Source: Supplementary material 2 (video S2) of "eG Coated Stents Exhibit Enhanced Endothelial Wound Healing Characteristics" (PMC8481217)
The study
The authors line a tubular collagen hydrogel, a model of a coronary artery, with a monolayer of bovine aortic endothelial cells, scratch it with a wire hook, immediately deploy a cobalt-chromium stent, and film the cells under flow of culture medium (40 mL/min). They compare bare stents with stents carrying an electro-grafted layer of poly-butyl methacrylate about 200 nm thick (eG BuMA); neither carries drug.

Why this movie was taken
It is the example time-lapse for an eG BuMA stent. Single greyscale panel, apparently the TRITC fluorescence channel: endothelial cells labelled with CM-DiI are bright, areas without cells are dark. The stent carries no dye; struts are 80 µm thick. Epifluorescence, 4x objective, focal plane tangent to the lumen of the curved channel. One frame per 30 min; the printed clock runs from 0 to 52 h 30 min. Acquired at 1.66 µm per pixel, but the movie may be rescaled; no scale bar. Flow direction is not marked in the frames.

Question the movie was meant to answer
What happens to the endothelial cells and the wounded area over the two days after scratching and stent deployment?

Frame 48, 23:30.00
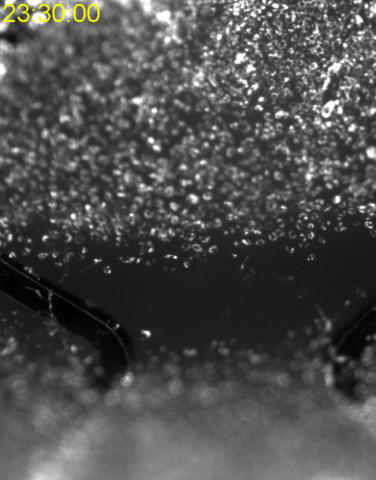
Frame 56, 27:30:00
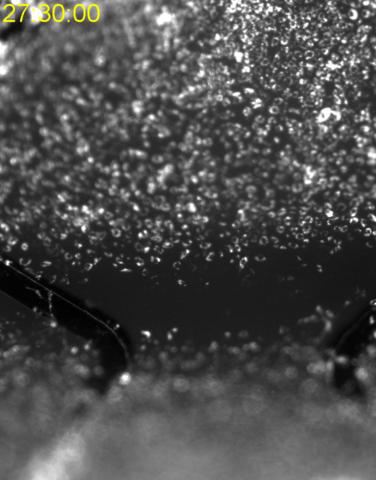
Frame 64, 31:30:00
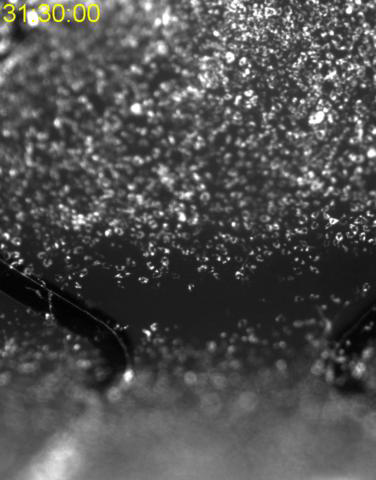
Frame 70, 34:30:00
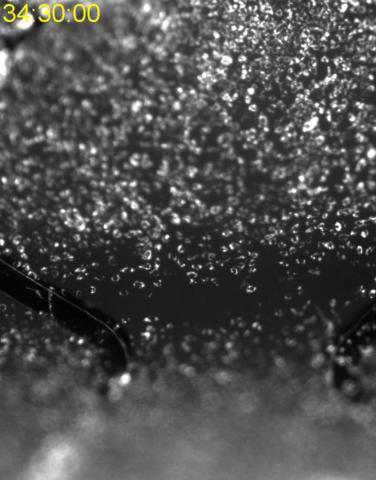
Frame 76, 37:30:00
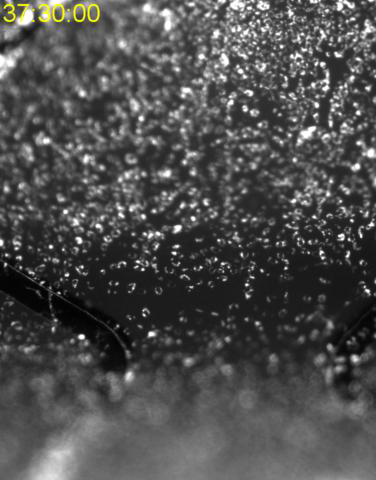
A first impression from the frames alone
Gaps keep opening beside the moving clump, as if in its wake. Seen: the slit at 22:30-24:00, the long opening at 37:30, the round gap at 40:30-41:00, the gap near 43:30 and the linked spaces at 49:30-52:30 all lie beside or behind the clump, although it moves several cell widths meanwhile. The notes attribute the gaps to general thinning. Inference: the clump may be a local cause, either by pulling neighbours as a contractile body, by not joining their junctions, or by leaving bare matrix behind. The reverse is possible, with gaps freeing the clump. Against: a broad opening near 45:00-48:00 lies well away from it.

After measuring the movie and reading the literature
No gap wake behind a bright cell clump
As this sheet of blood-vessel cells thins while closing a wound, dark gaps open in many places, and the one bright clump followed here had more gap behind it than cells at the same depth in only about half of the frames (29 of 57).

First, the limits. This is one clump in one movie, and no control movie can test repetition: the only other video shows deployment in transmitted light. Cause could not be tested at all. The comparison can reject a lasting wake, but it is weak against a brief or small one.

As the endothelial sheet spreads into the wound, its interior loosens: dark gaps in the right-hand part grow from about 12% to 26% of the area. A bright compact clump drifts 79 pixels toward the wound between frames 44 and 106. The first reader saw gaps beside and behind it and suspected a wake.

The gaps are really there in the images. The question is whether they favour the clump. Against 39 paths of cells at the same depth and times, the space behind the clump had more gap than the median in 29 of 57 frames, which is chance; it was above the 90th percentile in 7 frames and below the 10th in 7. Of the five episodes listed, four lie above the median but none reaches the 95th percentile, and the opening at 37:30 is below it; its main body is 73 pixels away. From frame 61 to 75, about seven hours, the rear has unusually few gaps. Ground that the clump left is not significantly barer. A planted gap of 6 pixel radius lasting throughout would be found in 92-95% of trials, but in only 41% if present half the time and 18% if a third.

Some measurements favour a link. The slit at frames 46-52 abuts the clump and exceeds 35 of 39 references. Few gaps lie ahead of the clump, so rear exceeds front more than for any of 80 advected cells; with depth matching this falls to the 95th percentile, or the 62nd to 67th with other masks, and the tissue ahead is blurrier. Late gaps are more common near the clump than far away if depth is ignored.

My reading is that the sheet thins and opens in several places and that the clump is its brightest landmark. That the openings are tears is inference; another patch of cells rounds up beside new gaps at frames 75-79. Dark areas may also be unlabelled cells.

The paper filters small gaps out of its wound area and shows them at 48 h in Figure 6, without comment on a clump. The nearest known work is spontaneous hole formation in moving monolayers. The lasting wake is not supported; one local slit remains.

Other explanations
1. Clump as local cause (pull, missing junctions, bare track): about 12%. For: frames 46-52 slit (35 of 39), rear exceeds front, 4 of 5 episodes above the median. Against: 29 of 57 frames overall, 7 h lull, no significant trail excess. A sustained wake of 6 px radius or more is disfavoured; an intermittent or smaller one is not excluded.
2. Depth and focus gradient making the wound side look gap-poor: explains much of the front-rear asymmetry (about 60% for that part). For: sharpness 19.6 front vs 25.6 rear; asymmetry depends on the mask after depth matching. Against: same-depth references share the gradient, yet the clump's front stays at the 0-5th percentile, so real crowding ahead remains possible.
3. Gaps free the clump (reverse cause): about 5%. Against: the clump keeps moving in frames 61-75, when gaps around it are few. Not directly tested.
4. Gaps are dim or unlabelled cells: cannot be excluded without a second label; would not by itself tie gaps to the clump.
5. Decoding artefact: six duplicate frames do not create gaps and were dropped in checks (the first trail test, a check, kept them; a check repeats it without).

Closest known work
Nearest: PMC13469578 (opened in passages), model of spontaneous holes in moving cell monolayers, citing MDCK experiments on soft gels. Same: holes opening inside a moving sheet on soft support. Differs: a model, epithelial reference system, nematic defects, no clump.
PMC12110144 (opened in passages): spheroids open a hole in a mesothelial monolayer. Same: a compact group making a local gap. Differs: foreign spheroids placed on top, not a clump within an endothelial sheet.
PMC4776176 (opened in passages): endothelial leader cells and migrating clusters. Differs: clusters at the leading edge; no gaps behind clusters in the passages read.
Eight searches surfaced no paper on gaps trailing a clump inside an endothelial sheet. Left as new: nothing established; the one early slit is a single event.

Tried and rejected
Advected-cell null alone: rear-minus-front beyond 80 of 80, but tracks merged to 29 end points and depth was unmatched; depth matching made it mask-dependent. Near/far comparison: excess after frame 76, not depth-matched. First segmentation returned no output, rerun in a check. Optical flow and tile correlation underestimate motion, so no excess speed is claimed. Absolute threshold 50 misses the frame-48 slit (zero gap around the clump in frames 44-60), so it is only a secondary check. Trail test of a check included duplicate frames; repeated without them in a check, same conclusion.

